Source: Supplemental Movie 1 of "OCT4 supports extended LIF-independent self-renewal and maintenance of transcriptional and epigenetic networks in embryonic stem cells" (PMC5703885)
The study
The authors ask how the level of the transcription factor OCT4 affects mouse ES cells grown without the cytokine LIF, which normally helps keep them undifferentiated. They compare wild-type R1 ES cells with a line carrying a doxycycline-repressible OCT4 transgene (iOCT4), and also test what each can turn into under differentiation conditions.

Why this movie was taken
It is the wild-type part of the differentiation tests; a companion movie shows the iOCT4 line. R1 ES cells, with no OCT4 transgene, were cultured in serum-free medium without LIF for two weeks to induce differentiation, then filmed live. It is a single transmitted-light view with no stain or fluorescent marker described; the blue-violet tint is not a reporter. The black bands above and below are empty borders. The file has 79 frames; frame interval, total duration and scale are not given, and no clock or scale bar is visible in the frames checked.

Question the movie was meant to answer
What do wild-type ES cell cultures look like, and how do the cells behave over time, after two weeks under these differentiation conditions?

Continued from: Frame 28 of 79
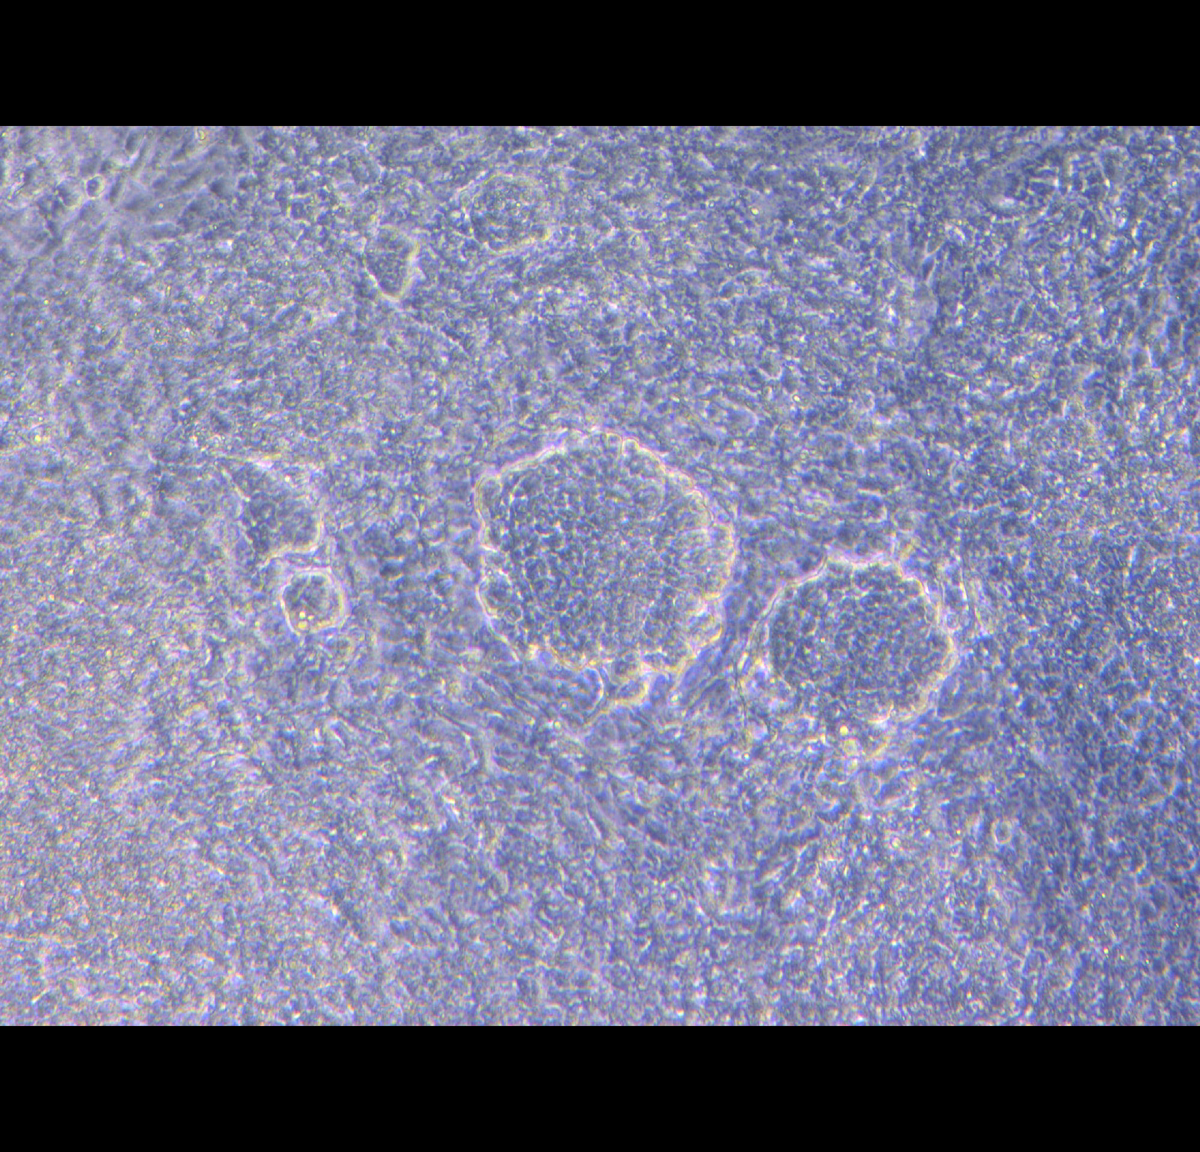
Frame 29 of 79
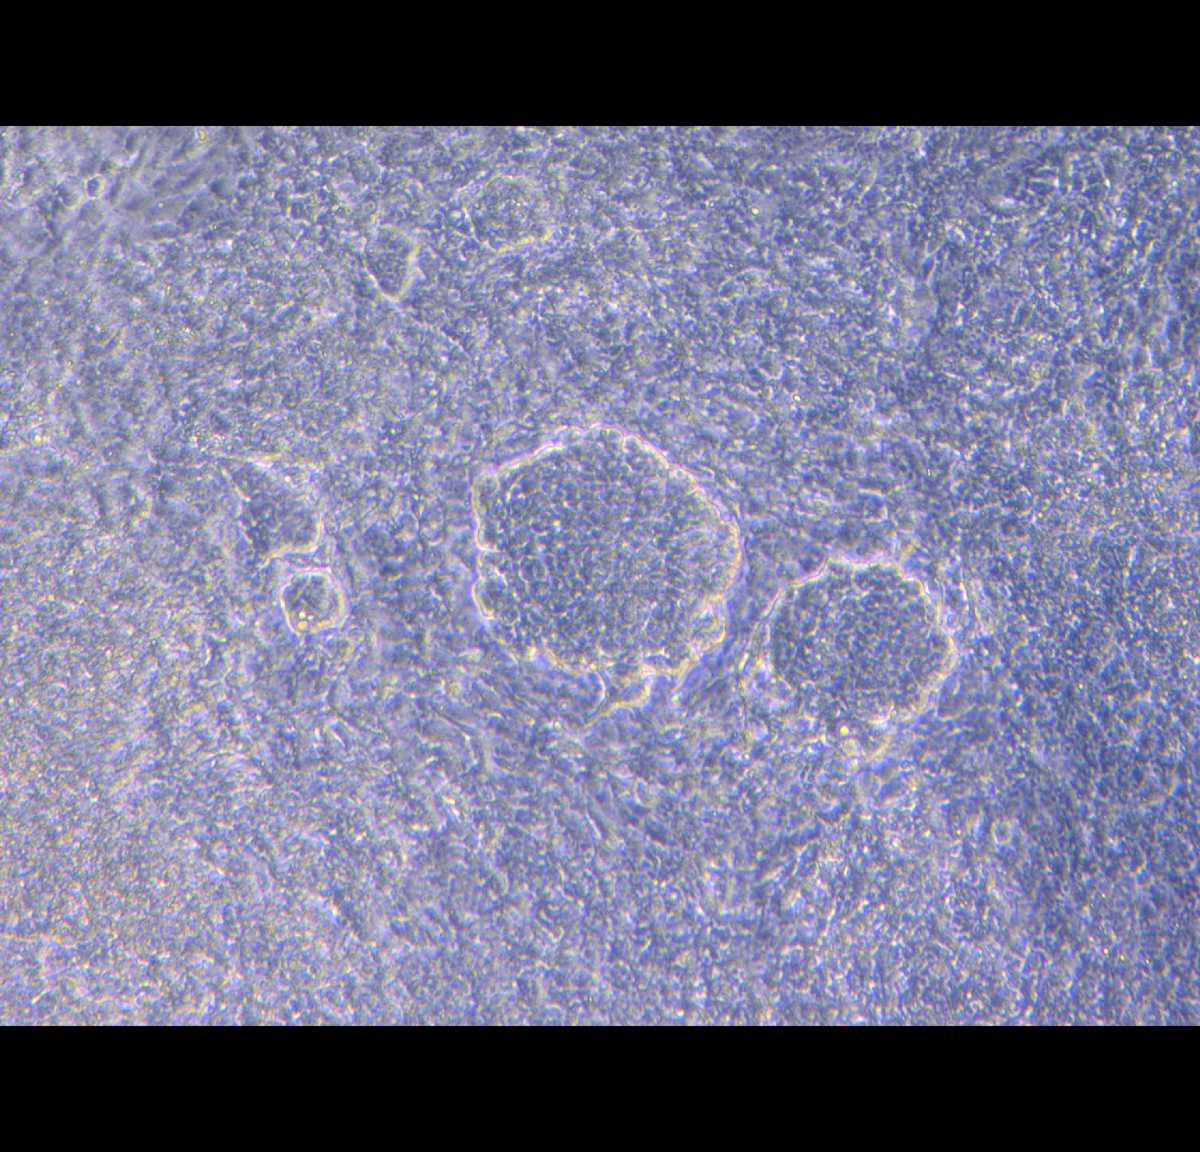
The central island is relaxing from its fourth contraction, again within about one frame. All its margins, left as well as right, have recovered roughly nine-tenths of their inward movement, and the bunched cells have spread back into a finer mosaic. The neighbouring island's near margin eases back as well, as if passively released.

The shortened state fills only a small part of each seven-to-nine-frame cycle. This fits a brief calcium transient in coupled cells, followed by a long rest while a probable pacemaker recovers and depolarises again. The right side's somewhat larger excursion could reflect more contractile cells there or softer attachment, and outline alone cannot separate these.

Because each beat is brief, sampling is a concern for the rhythm. However, every beat so far has left a small incomplete recovery in the next frame, followed by a slow outward creep through the rest, and nothing interrupts that creep between the visible beats. Hidden full-sized central beats are therefore unlikely so far.

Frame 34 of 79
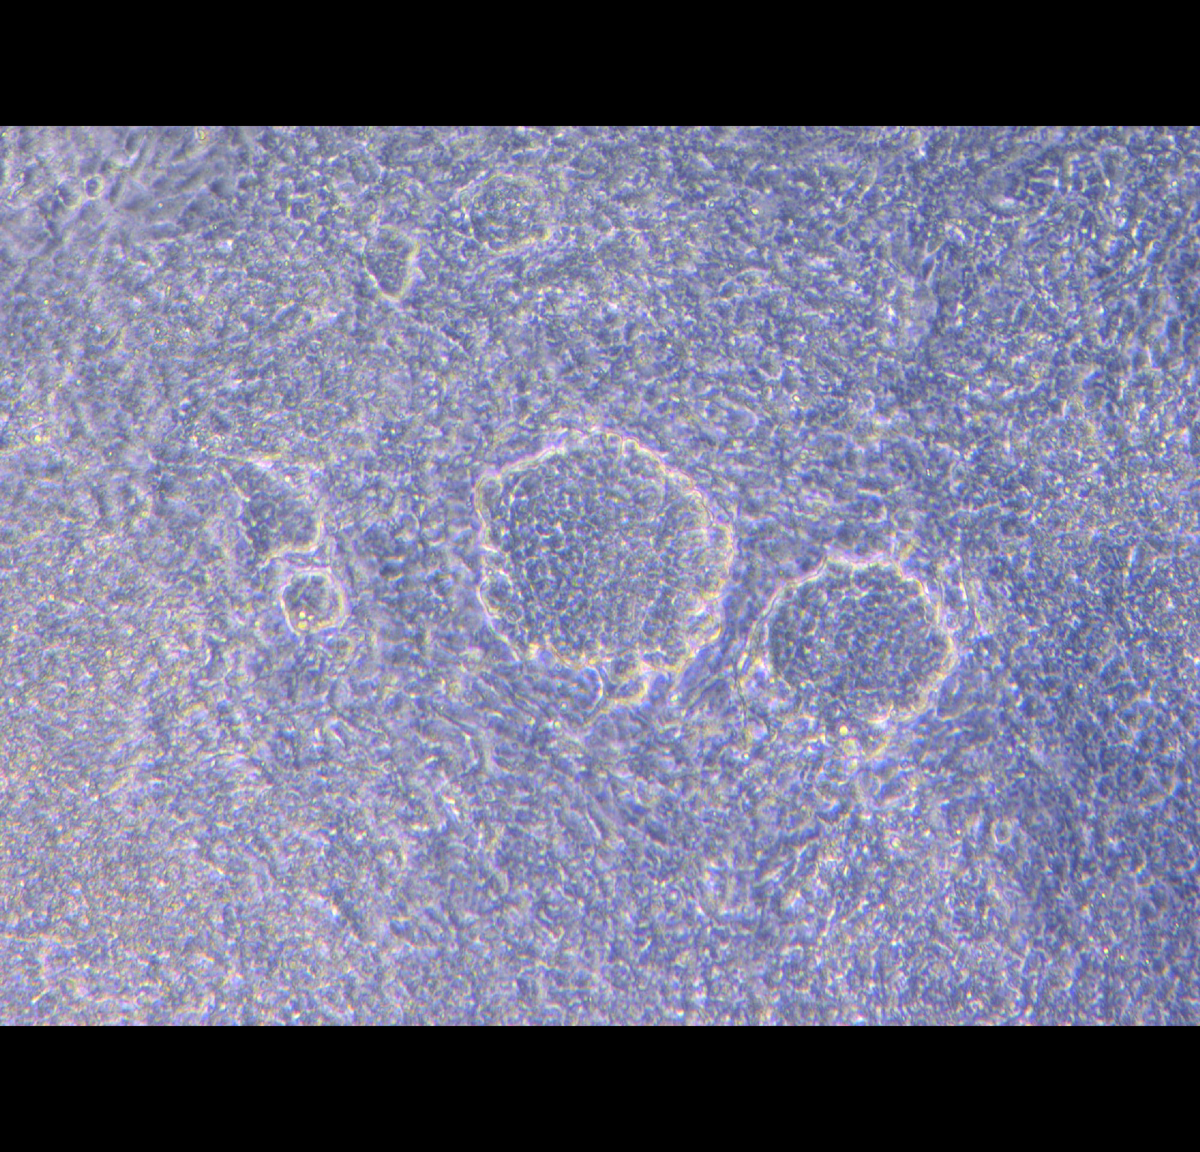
The central island is contracting a fifth time, and it has fired early: six frames after the fourth shortening, against earlier pauses of roughly seven to nine. By frame 34 its margins have drawn inward all round and its cells have bunched, with folds sharpening inside the left and right edges. The neighbour's near margin leans toward it while its far margin barely shifts, a passive tug.

The neighbour had fired alone at frame 31, its whole rim drawing inward while the central island stayed expanded and its facing margin was tugged slightly outward. It recovered by frame 32, when one of the small paired islands and the carpet at the far edge of the field also twitched, followed by the triangular island at frame 33. These sites fire at different times, so one trigger does not drive them all.

The central pauses are therefore variable. Pluripotent-cell-derived cardiomyocytes show such beat-rate variability in other work [PMC6773847], as pacemaker cells vary in how fast they depolarise and competing sites can trigger first. The neighbour's beat three frames earlier might also have advanced this one through stretch or weak electrical coupling, but one case cannot show that. The abrupt onset after a stable rest still favours excitation of coupled cells over slowly building tension.

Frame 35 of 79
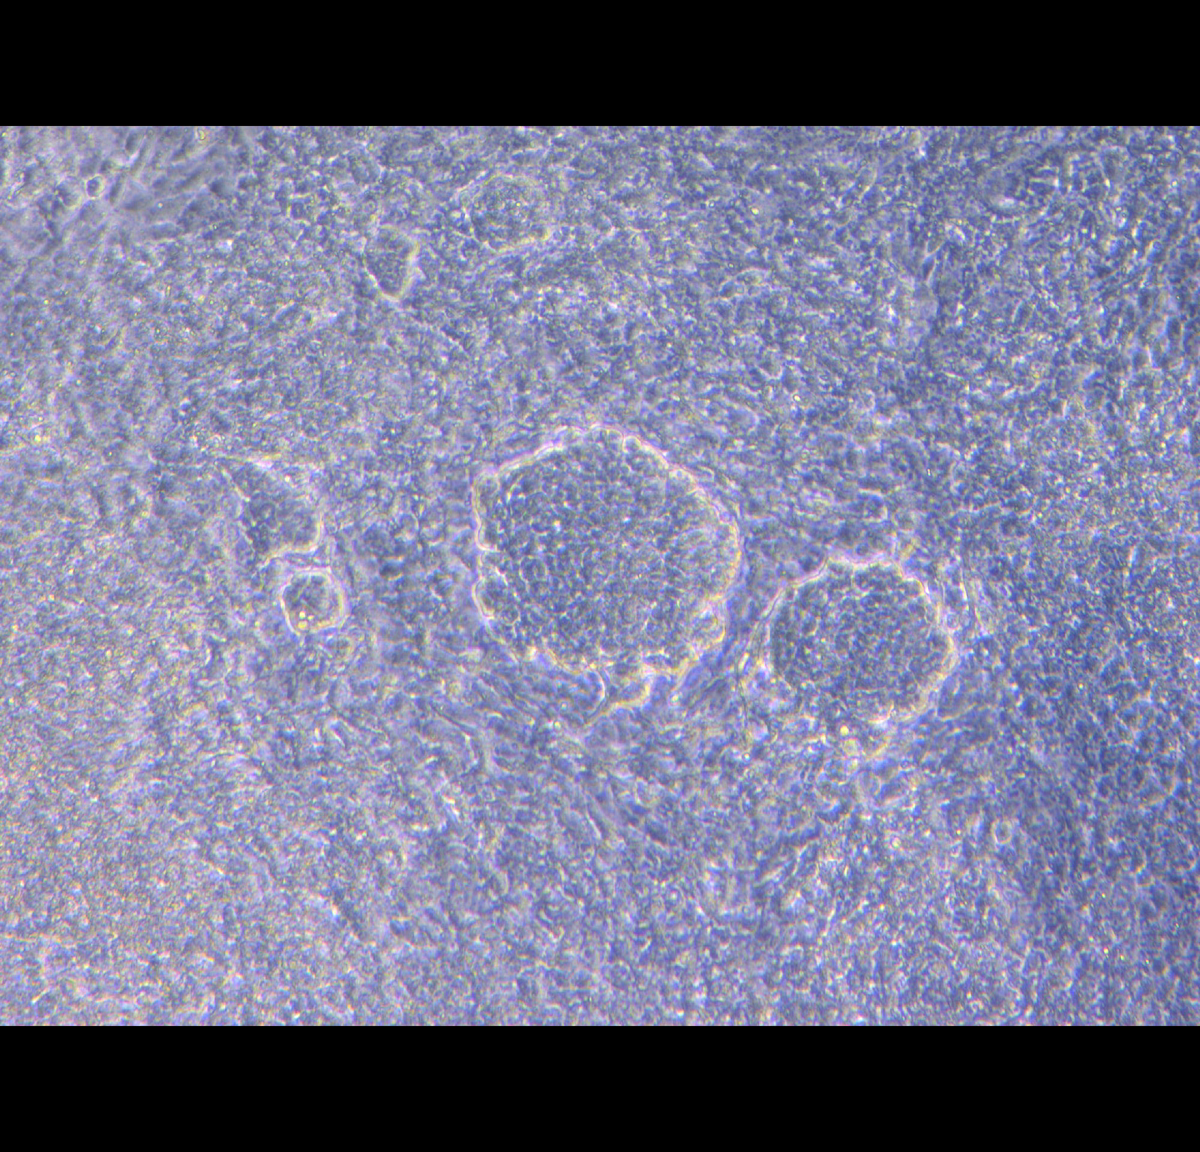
The central island is relaxing from its early fifth contraction, and this beat reverses within about one frame step, as the previous three did. Its margins have moved back out on all sides, the folds inside both side edges have largely opened, and the bunched cells have spread into an even mosaic. The neighbouring island's near margin eases back too, having only been tugged.

The shorter pause did not leave the island stuck in a shortened state, and it shortened about as far as after the longer pauses. The coupled cells had therefore probably recovered their excitability by then, with sodium and calcium channels available again. SERCA probably also clears calcium quickly enough for full recoil. This suggests that the variability lies in when the beat is triggered rather than in the contractile machinery, though single frames may miss each beat's peak, so small differences in strength mean little.

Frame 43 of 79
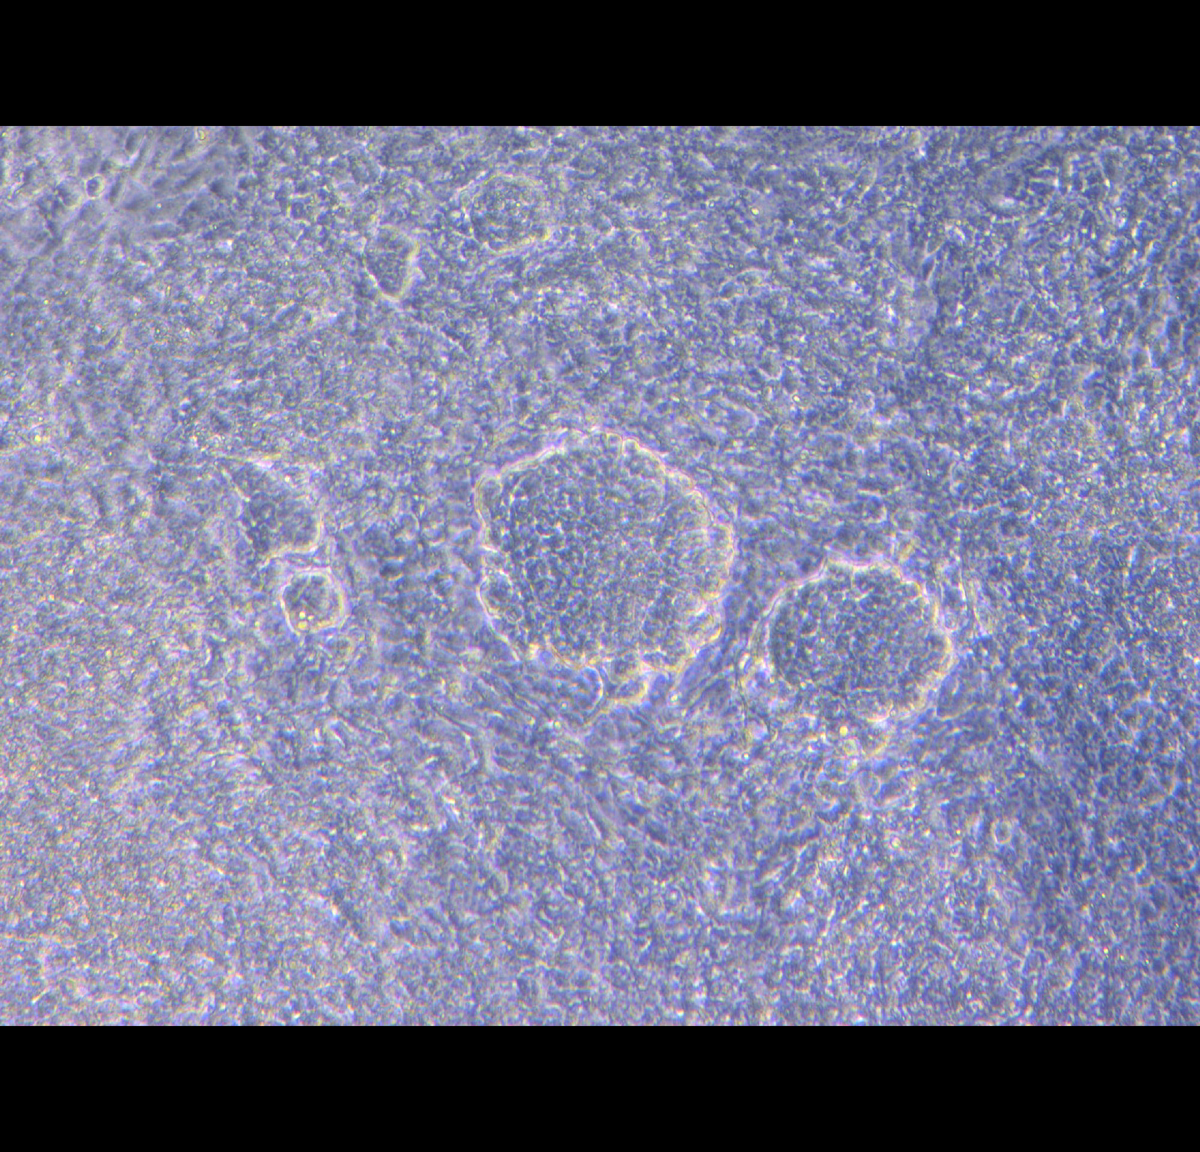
The central island is contracting a sixth time, nine frames after the early fifth beat, so the short pause did not begin a lasting acceleration. Its outline rested expanded through frame 42. By frame 43 its margins have drawn inward all round, its cells have bunched, and folds have reappeared inside the right edge. Pauses of about seven, eight, nine, six and nine frames suggest a pacemaker whose pace varies from beat to beat, or competing sites that sometimes trigger first.

The neighbouring island is beating too, and it began first. Its rim had already moved slightly inward on every side at frame 42, when the central island was fully expanded. Now its far, upper and lower margins are drawn in, while its near margin is held close to its resting place because the central island pulls it the other way. The neighbour therefore makes its own force here and leads by less than a frame.

Earlier in this rest, the smaller of the paired islands twitched at frames 37–38 and the carpet at the far edge at frame 39, with no central response.

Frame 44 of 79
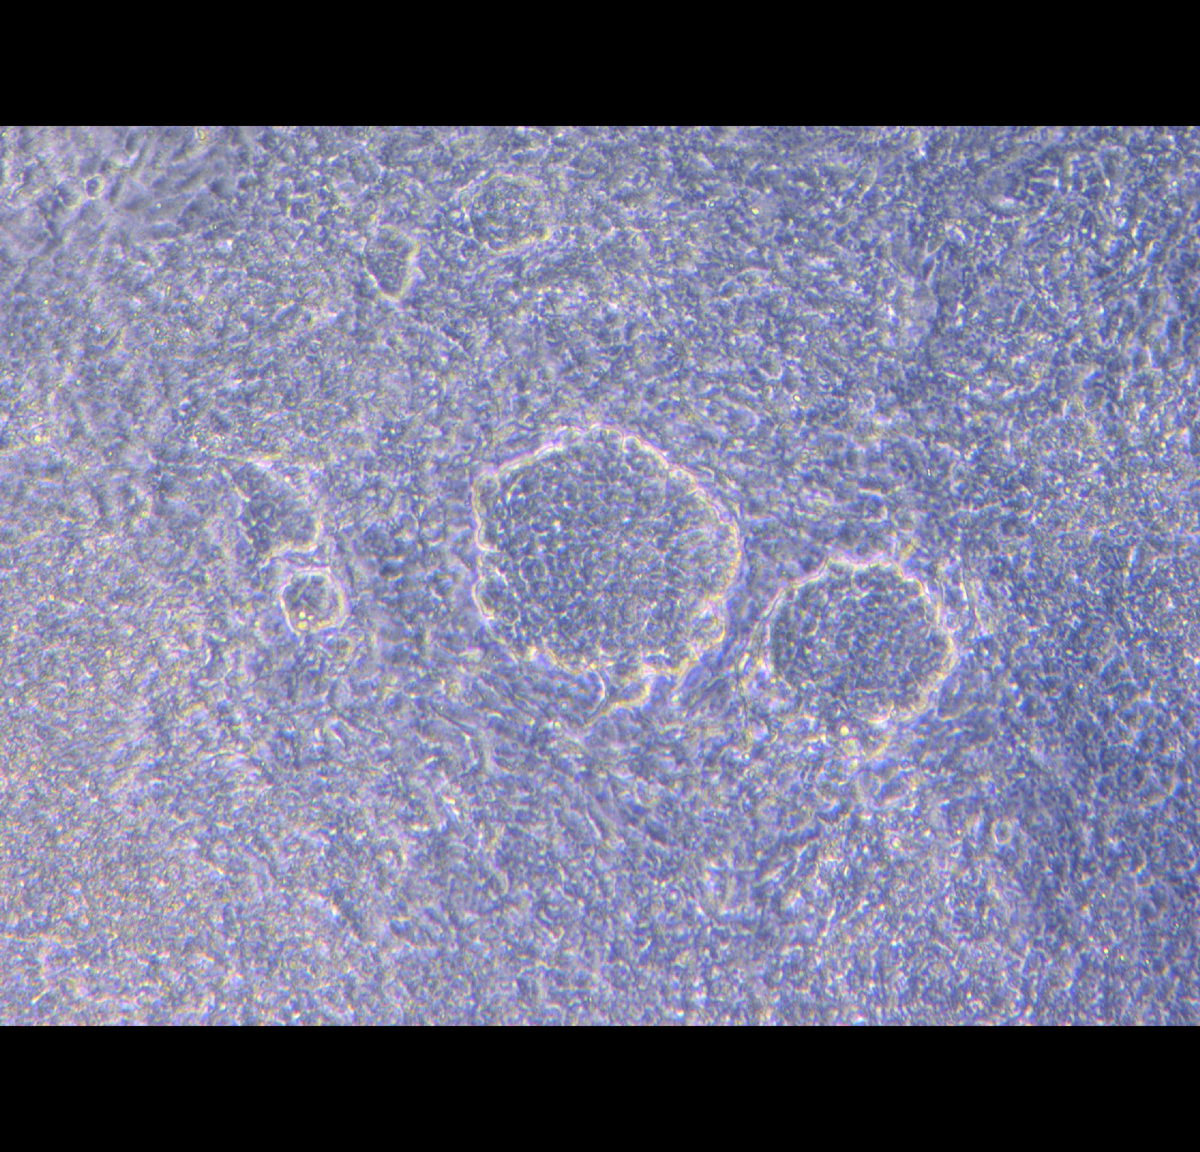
Both large islands are relaxing after their overlapping beats, again within about one frame step. The central island's margins have moved back outward on all sides, the deep folds inside the right edge have largely opened, and the crowded cells have spread into an even mosaic. The cells keep their arrangement through another cycle, so the force is probably generated and released without breaking junctions.

The neighbour's far and upper margins move outward as its own contraction ends. Its near margin hardly changes, because its own pull and the opposing tug from the central island had nearly cancelled there and both are released together. The movement is therefore best explained by active contraction of the neighbour with tugging added.

Overlap does not show that one island triggered the other. The two have also fired several frames apart, so this may be a chance alignment of two rhythms. One of the small paired islands on the far side twitches in this same frame, as the large islands recover, which again shows activity at other sites.

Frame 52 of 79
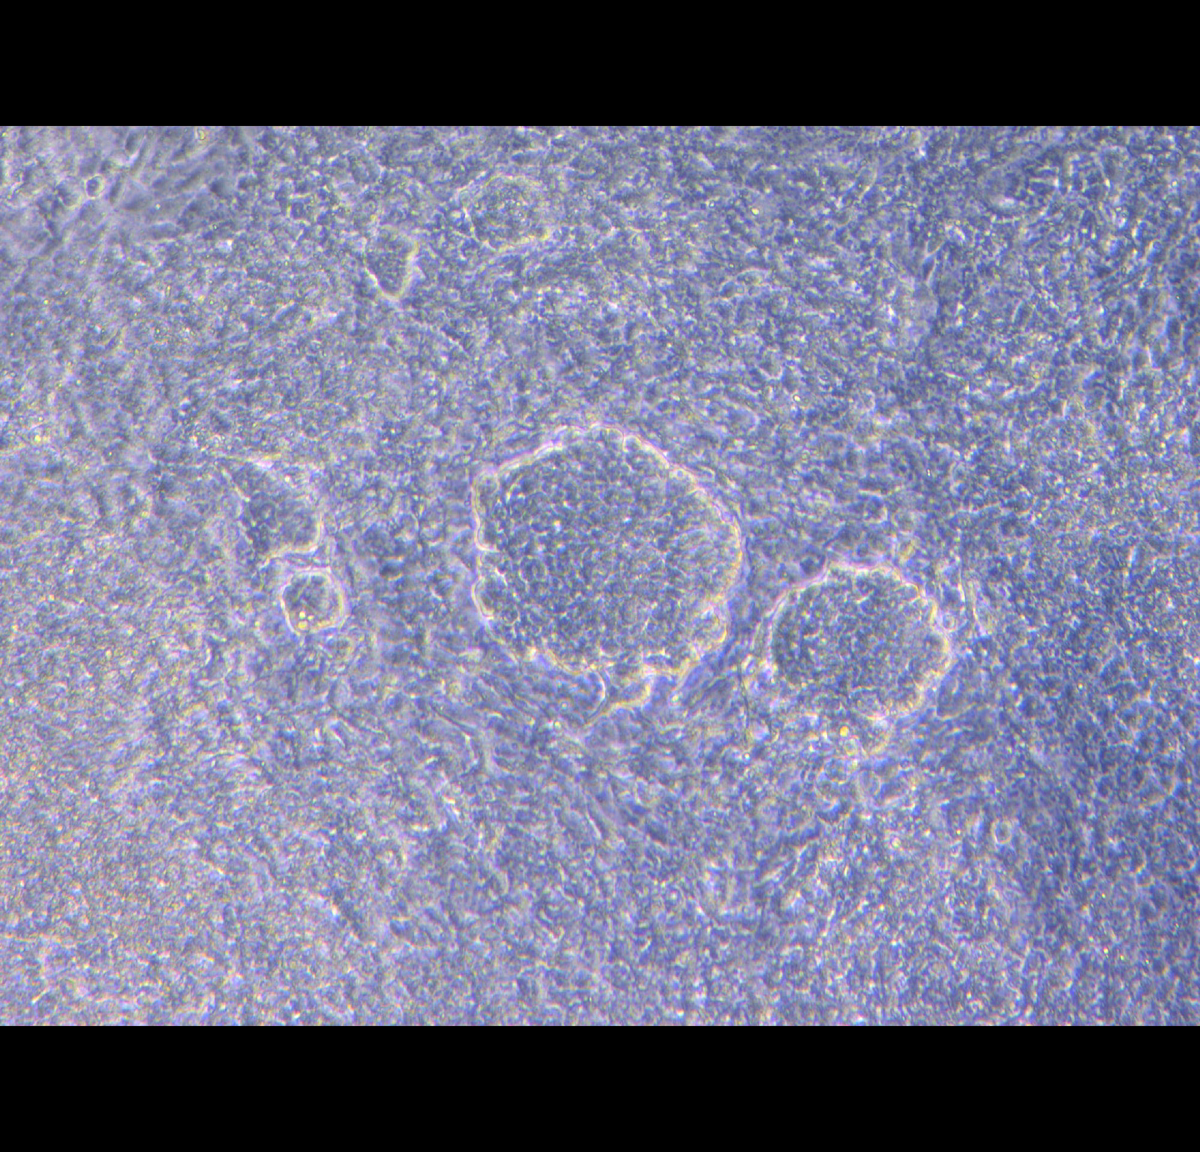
The neighbouring island is contracting on its own, two frames after the central island fired its seventh beat. That central beat came at frame 50, seven frames after the sixth: its margins drew in on all sides and folds returned inside the right edge, while the neighbour was only tugged. The central island had nearly recovered by frame 51. By frame 52 the neighbour's whole rim has drawn inward by about 5% of its radius and its cells have bunched, while the central island stays expanded.

The neighbour's near margin moves away from the central island, so a pull from there cannot explain this. It shortens at least as much for its size as the central island does, so it is a strong contractile patch, probably cardiomyocyte-like. The triangular island twitches in the same frame.

Excitation could have crossed slowly from the central island, or each may have its own pacemaker. The neighbour fires nine to ten frames after its own last beat, about its usual spacing, and earlier it fired with no central beat just before it. That favours its own pacemaker.

